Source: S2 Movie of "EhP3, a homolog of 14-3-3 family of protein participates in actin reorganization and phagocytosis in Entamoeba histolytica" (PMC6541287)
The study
The authors ask what EhP3, one of three 14-3-3 isoforms of this parasitic amoeba, does in motility and in phagocytosis, using live and fixed imaging, antisense knockdown, overexpression and binding assays.

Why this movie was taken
It is the live-imaging part of the description of where EhP3 is during uptake of human red blood cells. Trophozoites express full-length EhP3 with GFP at its N-terminus (green) from a plasmid; no knockdown is used here. The red blood cells were stained beforehand with the dye DiD (red) and added to the amoebae in a glass-bottom dish at 35 °C. Single panel, two-colour confocal time-lapse, 55 frames. The printed clock runs from 0:00:01.770 to 0:00:02.310, about 0.01 per frame, matching the 10 ms interval in the methods; this seems very short for phagocytosis, so the true time scale is uncertain. Scale bar 10 µm.

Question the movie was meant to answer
Where is GFP-EhP3 in the amoeba while it interacts with red blood cells, and does its distribution change over time?

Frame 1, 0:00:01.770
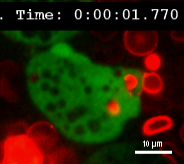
The trophozoite is feeding on red blood cells, and the experiment asks whether EhP3 is recruited where it grips and engulfs them. From other work, *E. histolytica* binds red cells largely through its Gal/GalNAc lectin. Calcium- and lipid-responsive kinases then drive actin assembly into a cup that closes into a phagosome. The amoeba can also nibble off pieces of a cell. 14-3-3 proteins are usually dimers that bind phosphorylated partners, so EhP3 could link such signalling to actin, but this movie can report only its location.

At this moment GFP-EhP3 fills the cytoplasm and is excluded from the many vacuoles. It is brighter in a rounded bulge away from the contacted red cell, probably a pseudopod or bleb of vacuole-free cytoplasm. One red cell, outlined by the membrane dye DiD, presses against the amoeba's edge. Just inside lies a compact DiD-rich body, with another deeper and a faint one in a vacuole at the far side, suggesting earlier uptake, though one optical plane cannot prove they are enclosed. GFP-EhP3 is weaker around the body nearest the contact, and no distinct cup of it embraces the attached cell. The thin overlap at their border could be blur between adjoining signals.

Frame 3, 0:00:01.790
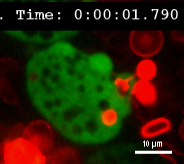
The trophozoite now appears to be pulling on its prey: a DiD-labelled strand joins the body just inside the contact to the upper of the two red cells outside, and the contact edge draws back about 2 µm with both cells following. The amoeba is probably stretching red-cell membrane through a narrow neck, as in nibbling or suction-like uptake. The inner body caps a GFP-poor pocket with a faint DiD rim, so the strand may lead into a compartment that is not yet closed, rather than the finished phagosome I first suggested. The lower red cell, which the strand does not visibly reach, changes from outlined to filled with DiD, through crumpling or because the plane now grazes its membrane. The deeper body looks rounder and larger, probably also from a focus shift.

Meanwhile a smooth, vacuole-free bulge appears beside the contact within one frame as the first bulge flattens, resembling a pressure-driven bleb, though 10 ms seems too short for one this large. GFP-EhP3 is bright in it, perhaps only because organelle-free cytoplasm flowed in. It still forms no distinct collar around the strand or ring around the deeper body.

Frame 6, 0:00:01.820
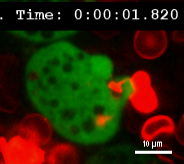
The trophozoite keeps its grip and now holds its prey on a tapered arm of cytoplasm. The flank below the contact smooths into this arm, whose tip presses against both red cells, and their near sides bend around it. The DiD strand persists while the inner body moves about 2 µm deeper and the upper red cell follows, which supports towing of stretched red-cell membrane. Actin and myosin probably supply the force, though neither is labelled. Neither cell is engulfed yet.

The deeper DiD body shrinks and gains a tail toward the amoeba's edge. This could be ingested membrane deforming, or the plane leaving a sphere and cutting an out-of-focus neck; digestion is unlikely so quickly.

The neighbouring bulge broadens and stands out less from the cell body, as if a bleb were settling back into it. GFP-EhP3 brightens in the arm by more than a fifth, to about a third above the vacuolated body but still below the bulge. The gain fills the arm broadly, so cytoplasm thickening behind the contact could explain it. The rim at the contact is mostly a DiD increase, so it is weak evidence for EhP3 recruitment.

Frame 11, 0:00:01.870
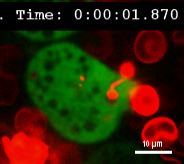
The trophozoite now has one red cell drawn into a dumbbell. A rounded DiD-rich bead about 3 µm wide sits against one side of a GFP-poor pocket inside the amoeba, joined by a lengthening neck to a ball about 4 µm wide outside. The two prey separate, and the neck leads only to the smaller. The larger cell still touches the arm's tip but rounds up. This fits suction-like uptake, with a tight, probably actin-rich collar constricting the prey. In other work, nibbling by this amoeba makes a similar tunnel between a partly ingested cell and a compartment not yet enclosed (PMC8616307). The neck has not visibly broken, so neither nibbling nor whole-cell uptake is settled.

The neighbouring bulge merges into the flank as the arm broadens, leaving cytoplasm on both sides of the neck. GFP-EhP3 dims in the bulge while it rises in the arm, until the two match at about 1.5 times the vacuolated body. The arm is therefore enriched, but broadly, as cytoplasmic filling would produce, and there is no resolvable collar around neck or bead.

The deeper body fades while two small DiD-positive spots appear centrally, probably ingested fragments crossing the focal plane.

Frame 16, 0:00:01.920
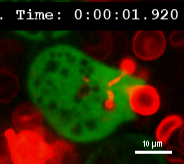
The trophozoite now works on two red cells at once. Around the larger one, its broad arm advances as two flanks that reach a little way along both sides of the prey, like the start of a phagocytic cup. Between them, the red cell's near side is drawn into a DiD-positive wedge pointing into the cytoplasm, so its earlier rounding was not release. Local actin assembly probably pushes the flanks forward while adhesion and suction pull the wedge inward.

The smaller prey stays outside, but its inner bead moves deeper and shrinks as the neck lengthens and bends, as if membrane were being drawn out into a tube. The gap in the neck could be scission or a loop leaving the plane. The GFP-poor pocket persists around the bead, which suggests an enclosing vacuole.

GFP-EhP3 is clearly brighter in the vacuole-poor front, including both flanks, than in the vacuolated body, by roughly a third to a half. It declines slightly toward the prey instead of peaking there, so no cup lining is resolved. A GFP-poor vacuole with patchy DiD appears centrally, probably an older phagosome entering focus, and it has no EhP3 ring.

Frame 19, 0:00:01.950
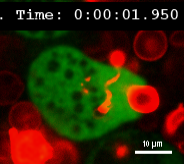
The trophozoite continues both uptakes, and the cup around the larger red cell deepens. Its lower flank advances about 1 µm, so cytoplasm now reaches nearly halfway along both sides of the prey. The prey's inward wedge blunts into a broad face, suggesting that cup growth, probably driven by actin, now contributes more than suction.

The smaller prey swings rearward along the amoeba's surface by about 3 µm, still tethered and still about 4 µm wide. Its bead widens into a club at the edge of a GFP-poor vacuole faintly rimmed by DiD, so its earlier shrinkage was probably a focus effect. Red-cell material may be feeding into this compartment, though no net transfer is measurable. The neck segments stay aligned, favouring a loop out of focus over scission.

GFP-EhP3 remains brighter throughout the vacuole-poor front, without a distinct cup lining, neck collar or vacuole ring. This broad enrichment could reflect organelle exclusion as well as binding. The central vacuole gives way to DiD-positive spots, probably older ingested membrane.

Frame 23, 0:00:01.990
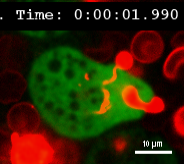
The trophozoite now squeezes the larger red cell instead of simply surrounding it. After little initial change, the cup's upper flank dents the prey from one side, then swells forward about 2 µm and folds it into a bent dumbbell. A lobe inside the cytoplasm connects through a neck about 2 µm wide to one about 5 µm wide outside. Such one-sided indentation suggests a protruding lip, driven by actin or pressure, more than an evenly tightening ring, though a tilted ring could look similar in one plane. The smooth cup I described was therefore a prelude to constriction, and both prey are now being taken through necks.

The smaller prey slides back toward the front, still tethered. Its inner club thins to a frayed end and the vacuole disappears from view, so feeding into that compartment remains unsupported.

GFP-EhP3 fills the advancing lip without exceeding the surrounding front cytoplasm. Even at this new constriction, it forms no resolvable collar.

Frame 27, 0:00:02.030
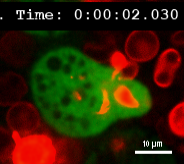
The trophozoite's front now closes over the inner lobe of the larger red cell. The outer lobe disappears from the plane almost at once, leaving only DiD at the tip. The inner lobe's tail then withdraws about 3 µm from the edge as GFP-filled cytoplasm rounds over the opening. The inner lobe does not swell to match the loss, so rapid swallowing of the whole cell seems less likely than severing, as in nibbling, or the outer lobe slipping out of focus. The faint DiD left at the front fits a remnant above or below the plane, so a sealed phagosome is not proven.

The smaller prey stays outside and briefly shows a hollow centre, so it is membrane-bounded. Its inner neck fades, leaving the deep strand isolated and making scission harder to dismiss. A third red cell comes into focus against the front's flank.

GFP-EhP3 remains bright throughout this front and fills the closing gap, but forms no resolvable ring around the ingested lobe.

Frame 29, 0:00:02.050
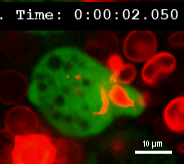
The trophozoite's front now pulls back, carrying the larger red cell's inner lobe inward. Its tip retreats about 1.5 µm and narrows, while the lobe keeps its shape and its distance from the tip, so this is mainly retraction of the arm, probably by actomyosin, rather than further swallowing. DiD reappears at and just outside the tip, so the outer lobe may only have left the plane; I leaned too far toward severing. The lobe now nearly abuts the deep strand, but fusion is not shown.

The smaller prey and hollow neighbour travel with the front, their DiD-positive bases converging there; that "third cell" could be another lobe of the same prey. An unattached red cell also changes from dumbbell to bean, a caution against reading every bent shape as squeezing.

At the opposite end, a small vacuole-free bulge appears abruptly, perhaps a bleb filled by displaced cytoplasm. GFP-EhP3 is bright there too, away from the uptake sites, supporting organelle exclusion over cup-specific recruitment.

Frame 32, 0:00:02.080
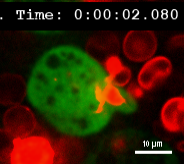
The trophozoite keeps retracting its feeding arm and returns the contents to the cell body. The tip withdraws and narrows by another 2 µm or so, carrying the larger red cell's inner lobe with it. Central vacuoles and a DiD-positive fragment drift 2-3 µm rearward, while a large vacuole near the cortex barely moves. This fits cytoplasm streaming back under actomyosin contraction.

The inner lobe now meets both the deep strand and the base of the smaller prey's neck, making one branched DiD-rich mass. Contact or blur could join them without fusion, but my assignment of these pieces to two separate prey is now less secure. At the tip the DiD fades, while a compact DiD spot brightens just outside and follows the arm, perhaps the outer lobe or a pinched remnant re-entering the plane.

The rear bulge smooths away and its bright GFP-EhP3 patch goes with it, as expected for a transient bleb. GFP-EhP3 also dims in the thinning arm, even beside ingested membrane, so its earlier front enrichment was not a lasting accumulation.

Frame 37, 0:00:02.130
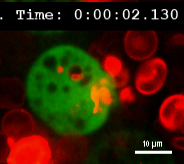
The trophozoite finishes retracting its feeding arm and rounds up, keeping part of its meal. The tip withdraws about 5 µm into the body and the DiD-rich mass packs closer behind the surface, consistent with actomyosin contraction, though pulling the plane off the arm would look similar. The neck to the smaller prey fades to a blurred patch while its outer ball stays about 5 µm wide, so scission is possible but unproven. The compact fragment outside broadens to about 3.5 µm and follows the retreating edge by about 3 µm, suggesting it is still tethered out of plane.

Deeper inside, a roughly 4 µm GFP-poor vacuole comes into view over a few frames with DiD collected along one side, probably an older phagosome containing partly broken-down red-cell membrane.

GFP-EhP3 becomes more even as the feeding arm is withdrawn: the vacuolated body brightens by about a tenth compared with the time of the cup, but the region behind the front stays modestly brighter. It forms no ring around the vacuole. The stronger GFP overlap on the ingested mass probably reflects cytoplasm above or below it, so it does not show recruitment.

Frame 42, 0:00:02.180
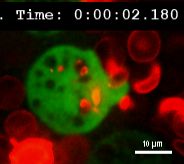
The trophozoite starts another bout of feeding, so the rounding I described was a pause rather than the end. Over several frames it pushes a vacuole-free pseudopod about 3 µm outward between the compact fragment and the prey at its flank, and a second shoulder then rises beside a faint red-cell outline. Together they make a shallow cup, probably driven by actin, though an arm re-entering focus could contribute. The prey inside this cup is changing: the filled ball of the smaller prey shrinks to about half its area and blurs, while the hollow cell beside it settles against the pseudopod's base with a small DiD knob on its inner pole. The amoeba is probably now gripping that hollow cell, unless both are lobes of one prey. The fragment is displaced sideways by about 2 µm and stays against the pseudopod, consistent with adhesion.

Inside, the DiD mass gradually loses its outer lobe and leaves a spindle, by compaction or loss from the plane. A roughly 3 µm vacuole with DiD on one side appears abruptly nearby, too suddenly to call new uptake. In the older vacuole, DiD changes from a crescent to a small ring and a separate spot, perhaps membrane breaking up into vesicles or the compartment turning.

GFP-EhP3 fills the new pseudopod and shoulder evenly, without a resolvable cup lining or vacuole ring, again favouring cytoplasmic filling.

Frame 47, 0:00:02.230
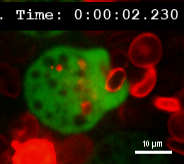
The trophozoite deepens the shallow cup into a broad, two-armed embrace around the hollow red cell. The upper shoulder gradually extends about 4 µm and widens while the lower pseudopod thickens, so growth rather than refocusing alone now seems likely, probably through actin assembly. The filled ball of the smaller prey drops out of view at the start, and its hollow neighbour sharpens into a clear DiD-rimmed oval about 6 by 4 µm, lodged between the arms and narrowing slightly, perhaps squeezed or turning. The cell being enclosed is therefore probably not the one first drawn in through the long neck, unless the two are lobes of one prey. A small DiD knob on its inner pole shows for much of this interval, possibly membrane pinched or pulled at the contact, but the outer side stays uncovered and uptake is incomplete.

Inside, the DiD spindle gradually fades to diffuse patches and the older vacuole's ring and spot become one blurred patch. The compact fragment outside fades too, so material leaving the plane is likelier than digestion or swallowing.

GFP-EhP3 is about 1.4 times brighter in both vacuole-poor arms than in the vacuolated rear, but evenly so. It falls toward the prey's inner rim instead of peaking there, so a specific cup lining is still unsupported.

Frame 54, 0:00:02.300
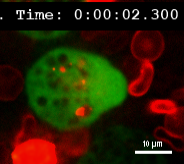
The trophozoite closes its two-armed cup over the hollow prey, probably completing this uptake. After holding almost still, the outlined prey abruptly gives way to a blurred DiD spot about 3 µm wide and 2 µm deeper, and the arms meet, leaving a shallow notch that soon smooths away. For about three frames this spot fills a GFP-poor pocket about 3 by 4 µm with cytoplasm on every side, so the prey now lies inside the amoeba at this level. The pocket then fills with GFP as its DiD fades, as expected if the plane passes off the end of a phagosome; sealing above or below is unproven. The slow embrace followed by a snap suggests actin-driven arms plus inward suction, although 10 ms seems far too short for such a step.

The front bulges forward about 1 µm at closure, then draws back about 1.5 µm. The bean-shaped red cell ends up against the front and moves back with it by about 2 µm, roughly twice as far as a free neighbour, without being indented. An older vacuole about 4 µm wide shows a growing DiD-rich body on one side, probably through rotation or focus rather than new delivery.

GFP-EhP3 fills the closed, vacuole-poor front evenly, rising smoothly from the pocket to the level of the surrounding cytoplasm with no ring. Even closure leaves no resolvable phagosome-specific accumulation.

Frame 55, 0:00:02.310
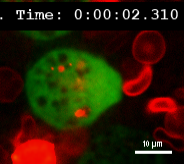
The trophozoite ends the movie still pulling its front back while apparently holding the next red cell. The tip retreats a further 1.4 µm and flattens at the contact, and the bean-shaped cell's near end follows by about the same distance. A free red cell nearby shifts by no more than about 0.5 µm, so the contact is probably adhesion, likely through the Gal/GalNAc lectin, with actomyosin pulling. The bean swings round and tapers toward the round red cell it still touches, as if tugged between the two. No cup or inward neck has formed, so this is attachment, not uptake.

Inside, DiD-positive bodies change only slightly, probably by turning or leaving the plane.

GFP-EhP3 stays about 1.5 times brighter through the vacuole-poor front than in the vacuolated body but does not peak at the contact. Across the movie its distribution does change, following protrusions, blebs and retraction; a thin or brief EhP3 layer at cups could still be missed without a cytoplasmic reference.

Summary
The *E. histolytica* trophozoite grips red cells, draws their membrane inward through narrow necks and advances arms of vacuole-poor cytoplasm around them. From other work, the Gal/GalNAc lectin mediates much of the binding and actomyosin drives uptake; neither is labelled here. At 1.770 the amoeba touches one red cell and already holds DiD-rich material. By 1.870 one prey is a dumbbell whose inner bead sits in a GFP-poor pocket, and by 1.920 a bent DiD strand runs deep into the cytoplasm while a cup starts around a larger red cell. That cell is squeezed at 1.990, and the front covers its inner lobe at 2.030. The feeding arm then retracts (2.050-2.130), carrying this DiD mass inward. A new pseudopod appears by 2.180 and becomes a two-armed embrace by 2.230 around a hollow red cell that had lain beside the smaller prey. The arms meet at 2.250, and a DiD-marked, GFP-poor pocket is then enclosed in this plane before fading by 2.300. At 2.310 the amoeba tugs another red cell. Scission and full sealing remain unproven in one plane. The printed times order events but probably not their true speed.

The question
Partly. GFP-EhP3 is throughout the cytoplasm and excluded from vacuoles. Its distribution does change. It is about 1.4-1.75 times brighter in vacuole-free regions than in the vacuolated body: the bulges away from or beside the prey (1.770, 1.790), the feeding front (1.870-2.030) and the later arms and front (2.230-2.310). It is most even after retraction (about 1.3 times, 2.150). EhP3 is therefore present, and broadly bright, where red cells are taken up. However, GFP falls toward the prey at each cup instead of peaking, and no neck collar or phagosome ring is resolved. A layer about 0.3 µm thick at twice the front's level should have shown at the 1.970 cup; a thinner, weaker or briefer one could be missed. Brightness also rises in blebs away from prey, and in the paper's other movie, with no red cells in view, bulges reach about 1.8-2.3 times the vacuolated body. The enrichment thus goes with protrusions and does not need prey. Organelle exclusion or cell thickness could explain it; without free GFP or a volume marker, selective recruitment is neither shown nor excluded.

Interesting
1. Red-cell membrane is drawn into long, bent strands (1.870-1.920), ending at a GFP-poor pocket. This could mean suction-like uptake or nibbling of pieces; a similar tunnel is known from nibbling by this amoeba (PMC8616307). I am confident of the strands, but unsure of scission. Fast volumetric imaging with separate membrane and content dyes, plus an actin reporter, would test it.

2. Vacuoles are sparse in the feeding front and crowded behind it (1.920, 2.310). A cortical actin network or cytoplasmic flow may sort organelles and clear space for uptake. The pattern is fairly clear; the cause is a guess. Vacuole tracking with an actin marker, before and after actin or myosin inhibition, would test it.

3. DiD lies at one side of some vacuoles or in small bodies (2.180, 2.310). Ingested membrane may collapse or fragment during digestion. My confidence is low because focus and rotation could mimic this. Pulse-chase feeding with 3D tracking and a pH reporter, with and without blocked acidification, would test it.

